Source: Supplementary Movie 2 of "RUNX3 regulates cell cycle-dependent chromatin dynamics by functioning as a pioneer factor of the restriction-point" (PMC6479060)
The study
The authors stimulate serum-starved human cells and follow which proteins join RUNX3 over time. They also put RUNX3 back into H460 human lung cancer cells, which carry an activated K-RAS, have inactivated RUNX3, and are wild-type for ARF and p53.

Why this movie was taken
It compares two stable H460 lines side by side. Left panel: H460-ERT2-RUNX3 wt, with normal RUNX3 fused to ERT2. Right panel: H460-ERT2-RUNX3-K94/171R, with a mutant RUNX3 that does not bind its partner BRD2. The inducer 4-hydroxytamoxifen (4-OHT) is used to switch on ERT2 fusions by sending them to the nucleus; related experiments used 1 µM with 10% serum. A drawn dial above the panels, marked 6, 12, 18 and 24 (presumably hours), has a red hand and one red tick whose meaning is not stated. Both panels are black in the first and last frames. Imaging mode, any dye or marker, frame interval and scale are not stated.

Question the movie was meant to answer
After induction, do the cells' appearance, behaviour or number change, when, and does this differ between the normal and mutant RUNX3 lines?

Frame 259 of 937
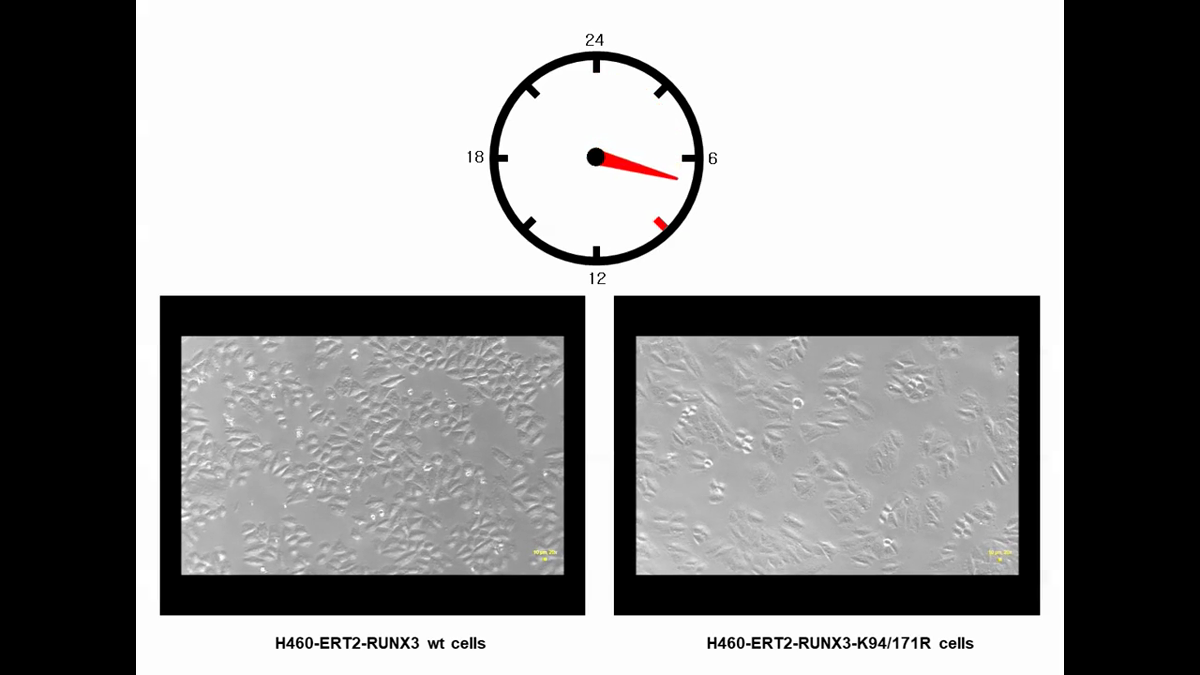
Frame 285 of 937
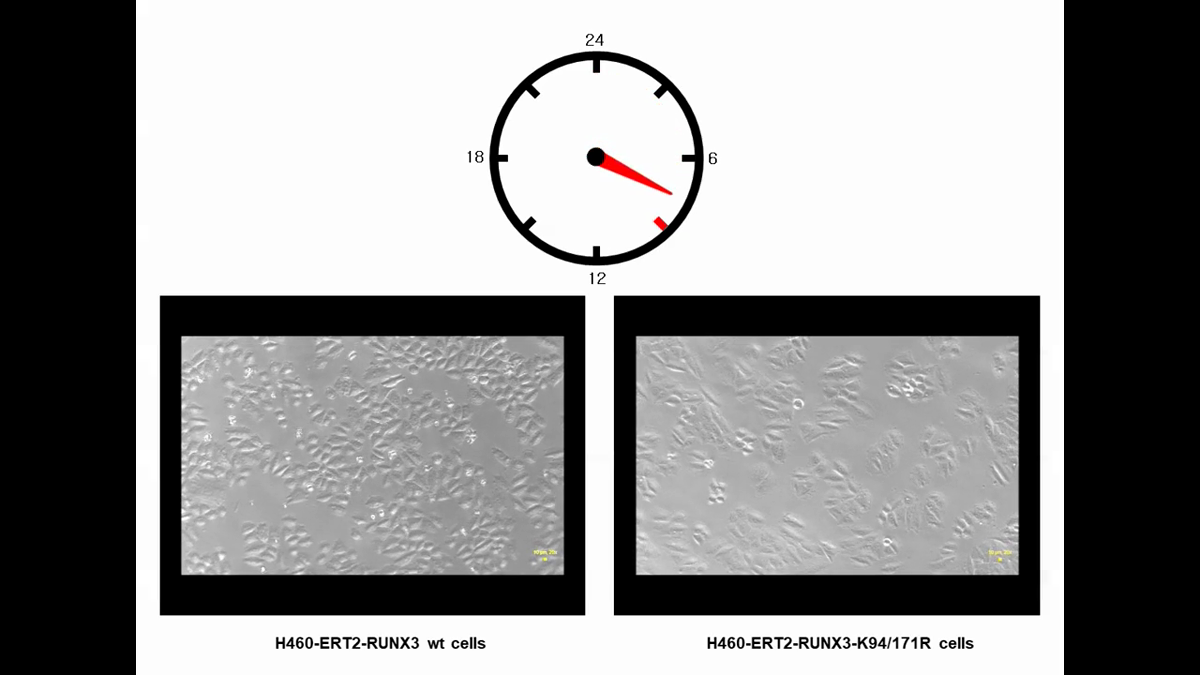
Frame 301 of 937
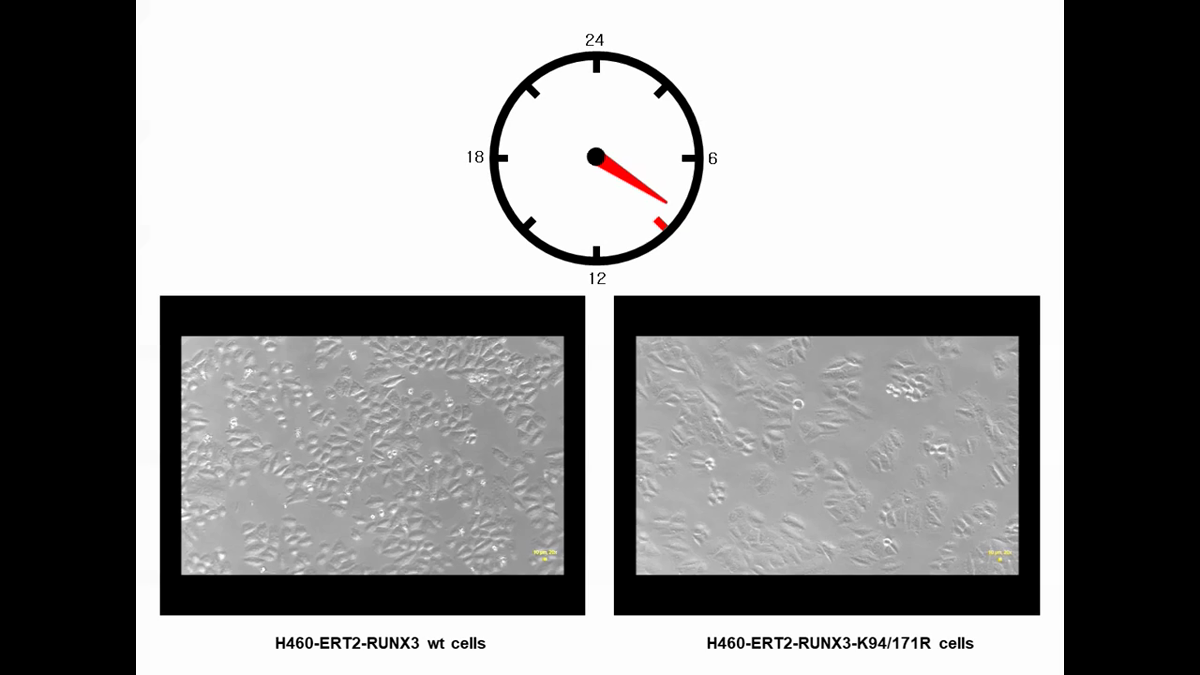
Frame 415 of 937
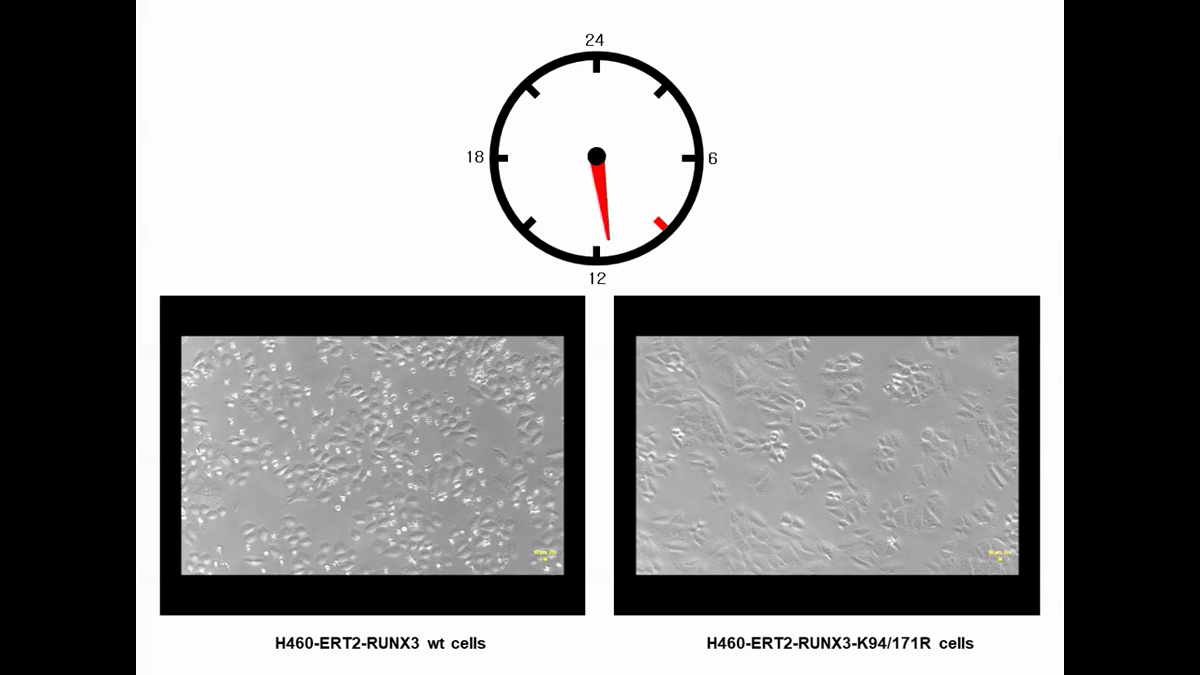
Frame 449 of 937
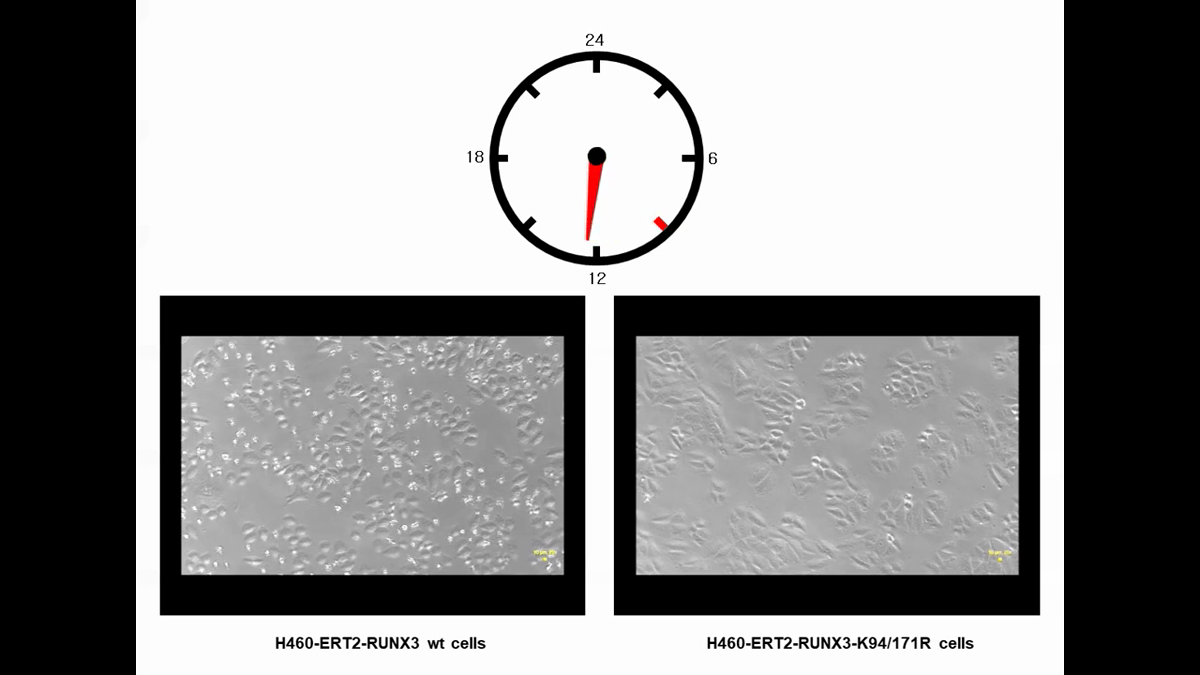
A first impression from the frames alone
The unexplained red tick coincides with the wild-type onset and could mark an intervention. Seen: the hand reaches the red tick near frame 339, when wild-type bright bodies begin to multiply. The tick is already drawn in the first frame, so it was chosen by the makers. Inference: it may flag the observed onset or a decision time, but it could also mark a drug addition or medium change. In that case the response would take an hour or less rather than about nine, which would point away from slow transcription and accumulation of ARF and p53. The whole mechanistic reading depends on this. The image clips also start after the dial has moved and continue after it stops, so true elapsed time is uncertain.

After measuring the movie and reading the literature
Red clock mark probably annotates cell death onset
The unexplained red mark at 9 on the movie's clock falls shortly before a wave of dying-looking cells in the normal-RUNX3 panel; nothing in the picture shows a treatment at that moment, so it is most likely a label for the onset, but no record in the paper says so.

What would settle this cannot be tested here: there is no dosing record, no acquisition time, no vehicle control and no second recording. I also withdraw one argument. I had taken a slow rise of bright cells before the tick as induced death already under way, but the mutant rises over the same frames.

In the normal-RUNX3 panel cells round, brighten and fragment, and cell-covered area falls; in the mutant panel it grows. No death marker is shown, so "dying" rests on shape. The question is whether the red tick at 9 marks a treatment, which would make death almost immediate, or labels its onset.

The tick is drawn from frame 1. The hand passes 9.0 at frame 329, ten frames earlier than first reported. The dial is not locked to the pictures: the hand starts at 31 and stops at 855, while the clips run 43-905 and 51-911. Elapsed time is uncertain by about an hour.

Of 248 wild-type spots that turn persistently bright in frames 200-500, 63 do so before the tick, 18 in the next 29 frames and 167 later. The best single change point is frame 355, dial 9.7, but its range, 295-370, includes the tick. The mutant has 101 events, 35 before the tick, with a change point at 319; it then falls back while the wild type stays high. Other thresholds place the wild-type rise anywhere from 274 to 338. So the wave lies near the tick, probably just after, and no sharp onset is defined.

No field shift or brightness step accompanies the tick. The same measures recover test shifts and find brightness steps elsewhere. This disfavours a treatment but does not exclude a gentle one.

The paper reports wild-type-specific apoptosis and cites this movie. In related assays 4-OHT goes in with serum, the fusion is nuclear at 8 h but not 4 h, ARF and p53 appear by 8 h, and Annexin V is 12%, 18% and 26% at 0, 8 and 16 h. Apoptosis genes are partly induced at 8 h. Death gathering pace at 8-10 h fits dosing near zero. The authors' stated 16 h start is later than the movie's wave; coarse sampling could explain this, untested. I found no mention of the tick in the text and supplements searched.

Conclusion: an editorial onset mark is most likely (about 75%, inference). A treatment mark has no positive evidence but is not excluded (about 6%). The claim covers one field per line. Nothing biologically new remains beyond a rough timing and a caution about the dial.

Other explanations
(1) Tick marks 4-OHT addition or a medium change, with death within about an hour: about 6%. For: wt change point 355 is 0.7 dial-h after the tick; 185 of 248 wt events follow the tick; dosing time in the movie is unstated. Against: no visible disturbance; related protocols add 4-OHT with serum; nuclear entry is seen at 8 h, not 4 h. A gentle addition between exposures could leave no trace.
(2) Tick marks a decision or sampling time: about 11%. Against: assays use 8 and 16 h, not 9, and the authors place the R-point about 4 h after stimulation. Not excluded.
(3) Decorative or accidental colour: about 8%. Nothing excludes it.
(4) Concerning the rise before the tick only: ordinary turnover, rounding or moving debris in both lines. Likely for much of it, because the mutant rises too and later falls back. It is compatible with any tick meaning.

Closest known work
Nearest: PMC6479060 (source, opened): same lines and inducer, wt-specific p53-dependent apoptosis. What is left: only a movie time course (wt event change point at dial about 9.7, range about 8.0-10.2) and the note that dial and clips are offset; no new biology. PMC10000377 (opened, passages; review): restates RUNX3-induced ARF-p53 apoptosis in H460; no movie timing in the passages. PMC10605764 (opened, passages): 4-OHT restores Runx3 by 8 h in mouse KPR cells and induces Arf; differs in being recombinase-based and p53-deleted, without apoptosis unless p53 is supplied. PMC3520901 (opened, passages): ER-E2F1 plus OHT, Bax assayed at 3 h, apoptosis counted at 48 h, so early responses to other ER fusions exist; different protein and cells. PMC7271993 (not opened, search listing only): time-lapse of TRAIL death in NCI-H460/geminin; different stimulus.

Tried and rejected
My earlier argument that death visibly begins before the tick is withdrawn as a wt-specific claim: the mutant shows a rise over the same frames, and the wt change-point range includes the tick. The broken-stick onset was not robust (frames 274-338 at three thresholds, pinned at the edge at a fourth). No step at frames 317-361 in position or brightness. First registration read zero because it included the static border; redone on inner crops, with known shifts recovered. Overlapping-window counts replaced by unique events. Wt spatial check, frames 264-328 against 329-393, by quadrant: 11 to 12, 14 to 15, 4 to 15, 12 to 23, so the increase across the tick is mainly in the lower half. Changes at 301 and 601 in both panels read as encoder keyframes. Movie 1 unusable as a control.

